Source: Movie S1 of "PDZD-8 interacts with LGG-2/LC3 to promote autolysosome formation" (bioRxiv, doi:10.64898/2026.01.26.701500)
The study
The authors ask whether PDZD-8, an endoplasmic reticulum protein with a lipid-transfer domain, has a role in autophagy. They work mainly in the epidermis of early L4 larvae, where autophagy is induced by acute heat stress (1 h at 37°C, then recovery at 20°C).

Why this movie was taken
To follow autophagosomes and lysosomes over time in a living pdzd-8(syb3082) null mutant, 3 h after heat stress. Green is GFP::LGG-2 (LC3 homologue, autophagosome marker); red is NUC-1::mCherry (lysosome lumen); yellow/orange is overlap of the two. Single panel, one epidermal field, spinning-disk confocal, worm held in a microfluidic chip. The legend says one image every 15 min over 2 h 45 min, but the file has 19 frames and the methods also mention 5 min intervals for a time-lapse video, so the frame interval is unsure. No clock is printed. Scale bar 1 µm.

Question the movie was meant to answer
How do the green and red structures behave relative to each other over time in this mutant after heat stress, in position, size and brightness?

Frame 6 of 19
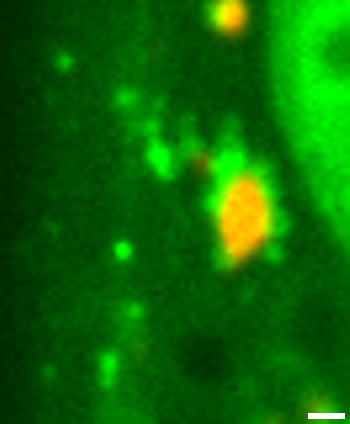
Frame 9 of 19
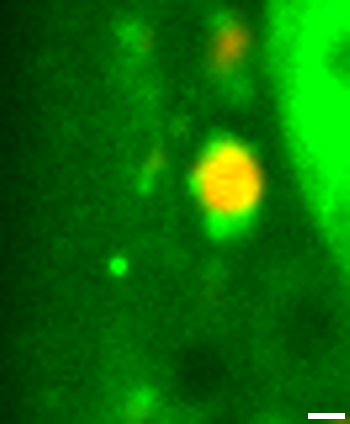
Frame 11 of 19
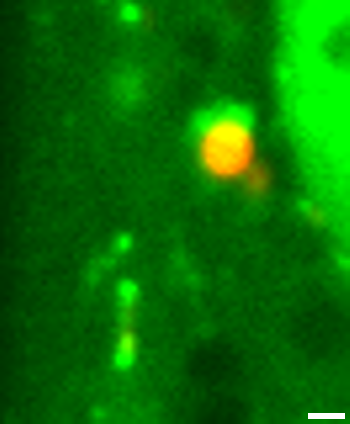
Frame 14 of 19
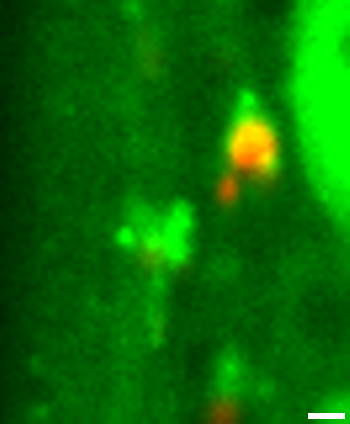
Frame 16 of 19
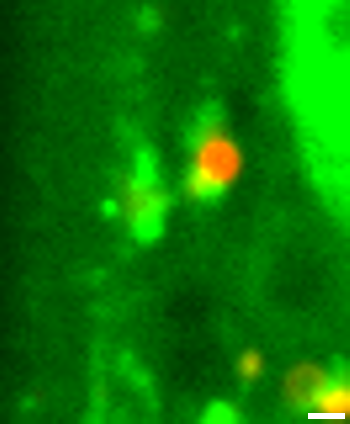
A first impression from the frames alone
LGG-2 persists in a NUC-1-filled compartment for about eight images, then is lost: late clearance rather than a block. Frames show strong LGG-2 over the sharp-edged NUC-1 outline from frame 5 to 12, a drop at 13, a rebound at 14, low signal at 15-16 and cytosol level at 17-18. Frames 5-12 span seven intervals (35 min at 5 min, 105 min at 15 min). Established: acid quenches GFP, and hydrolases degrade lumenal GFP::LGG-2 after fusion. Inference: without PDZD-8, fusion may go ahead while acidification or digestion lags and then recovers. Part of the overlap may instead come from autophagosomes stacked above or below, and there is no wild-type movie for comparison.

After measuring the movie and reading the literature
Mutant lysosome stays autophagosome-green, then clears and shrinks
In one worm lacking PDZD-8, one swollen lysosome overlaps the green autophagosome protein for about eight images, then loses it and shrinks, a sequence the authors already report and interpret.

What is missing comes first: no matched wild-type time-lapse, no z-resolved view and no pH readout exists in the material opened. Lag relative to wild type, position inside the lumen, and cause are therefore untested. Everything below concerns 1 compartment in 1 animal.

After heat stress, epidermal cells pack material into autophagosomes marked by GFP::LGG-2, which merge with lysosomes marked by NUC-1::mCherry. GFP should then fade in the acid, protease-rich lumen. The first reader saw one mutant lysosome stay green for about eight images, then clear.

The pixels agree. Green above cytosol within the red outline is 106-156 in 8 of 8 frames (5-12) without a trend, then 69, 95, 50, 54, 17 and -5. Other background and threshold choices give the same course. Random patches almost never match frames 5-12 but often match 17-18. Bleed-through is excluded, since red is maximal and green absent at frame 18. General bleaching is unlikely, though bleaching of a sealed pool is not excluded. The body shrinks from 1.7-2.0 to 0.8 um2.

Some measurements cut the other way. Core green exceeds rim green in 4 of 5 frames from 5 to 9; in frame 6 they tie, as docked vesicles would give. Rim and core rise and fall together over all frames (0.72). The rise at frame 14 is mostly at the rim, and frame 19 has green over the core again. Red is clipped in every frame, and over half of the core green is clipped in frame 5.

I infer late clearance from an enlarged autolysosome (about 0.7), helped by the authors' electron microscopy of autolysosomes full of undigested ER, whorls and lipid droplets and the rarity of large autolysosomes in controls. Acidification, digestion and repeated fusion cannot be separated. The other two movies have no fluorescence or time.

The finding is the paper's own. The Results, citing this movie, describe clustering, later fusion, enlarged double-positive bodies, and green that progressively diminishes with lysosome size. The Fig. 3A legend says the body remains for an extended period before fluorescence disappears. Its single arrowed lysosome shows this, unevenly, while red neighbours at the right edge show no yellow phase between 0:45 and 2:00, so not every lysosome follows the course. The authors call it a transient block and suggest a v-ATPase effect. The interval stays unsure: seven intervals are 35 or 105 min. Left as new is a trace for one compartment. Interest is low.

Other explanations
(a) Autophagosomes docked above, below or around the lysosome. For: green vesicles cover 0.79-1.00 of the rim sectors in frames 5-9; stacks had 0.5 um steps and the movie may be a projection; frame 6 core equals rim. Against: even fill and core above rim in 4 of 5. About 0.25 as main source in 5-9; about 0.6 for green at 13-16.
(b) Continual refilling by new fusions, so any one LGG-2 load lasts less than seven intervals. For: rim stays covered (0.58-1.00 in 5-12) and the body stays large in 6-9. About 0.5 as contributor; not testable here.
(c) LGG-2 on the outer membrane, which the authors raise. Unresolved; about 0.15 as main source, overlapping with (a).
(d) Bleed-through excluded; focus loss or bleaching of a sealed pool not fully excluded, about 0.05.
(e) A different lysosome swapped in between images: gradual size and position make it unlikely, about 0.05; phase-correlation drift was uninformative.
These are not exclusive.

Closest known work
Nearest: source preprint 10.64898/2026.01.26.701500 (opened): same movie, sequence and interpretation. Left as new: only an intensity and area trace for one compartment, and a caution about frames 13-16. PMC5617973 (opened at passages): GFP is acid-quenched in autolysosomes; lgg-2 null only delays autolysosome formation in allophagy; different gene and tissue. PMC10338037 (opened at passages): heat-stress autophagy with rab-7/epg-5 depletion; LGG-1, no PDZD-8. PMC9709239 (opened at passages): mouse PDZD8 loss impairs lipophagy; no LC3 time course in the passages read. PMC11374810 (opened at passages): RNAseK loss impairs autolysosome degradation with acidification intact, so persistence need not mean poor acidification. PMC8523718, PMC9279675, PMC9854033: search abstracts only.

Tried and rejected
Bleed-through (rejected). General bleaching and gross defocus (not supported; puncta are clipped, so the bleaching control is weak). Chance overlap (rejected for 5-12 only). Background and threshold choice (trace stable; the 250 red mask leaked at frame 7). Rim-to-core link: all frames Spearman 0.72, p=0.002, frames 10-17 0.31, p=0.46; the first goes with the docked-vesicle rival, though shared decline also gives it. Red intensity unusable. Other red compartments in the movie were small, at the edge or brief, and the object at (415,326) was the scale bar, so no second case within the movie. Phase-correlation drift uninformative. My earlier statement that the core is brighter than the rim throughout 5-9 was wrong for frame 6, and is corrected.

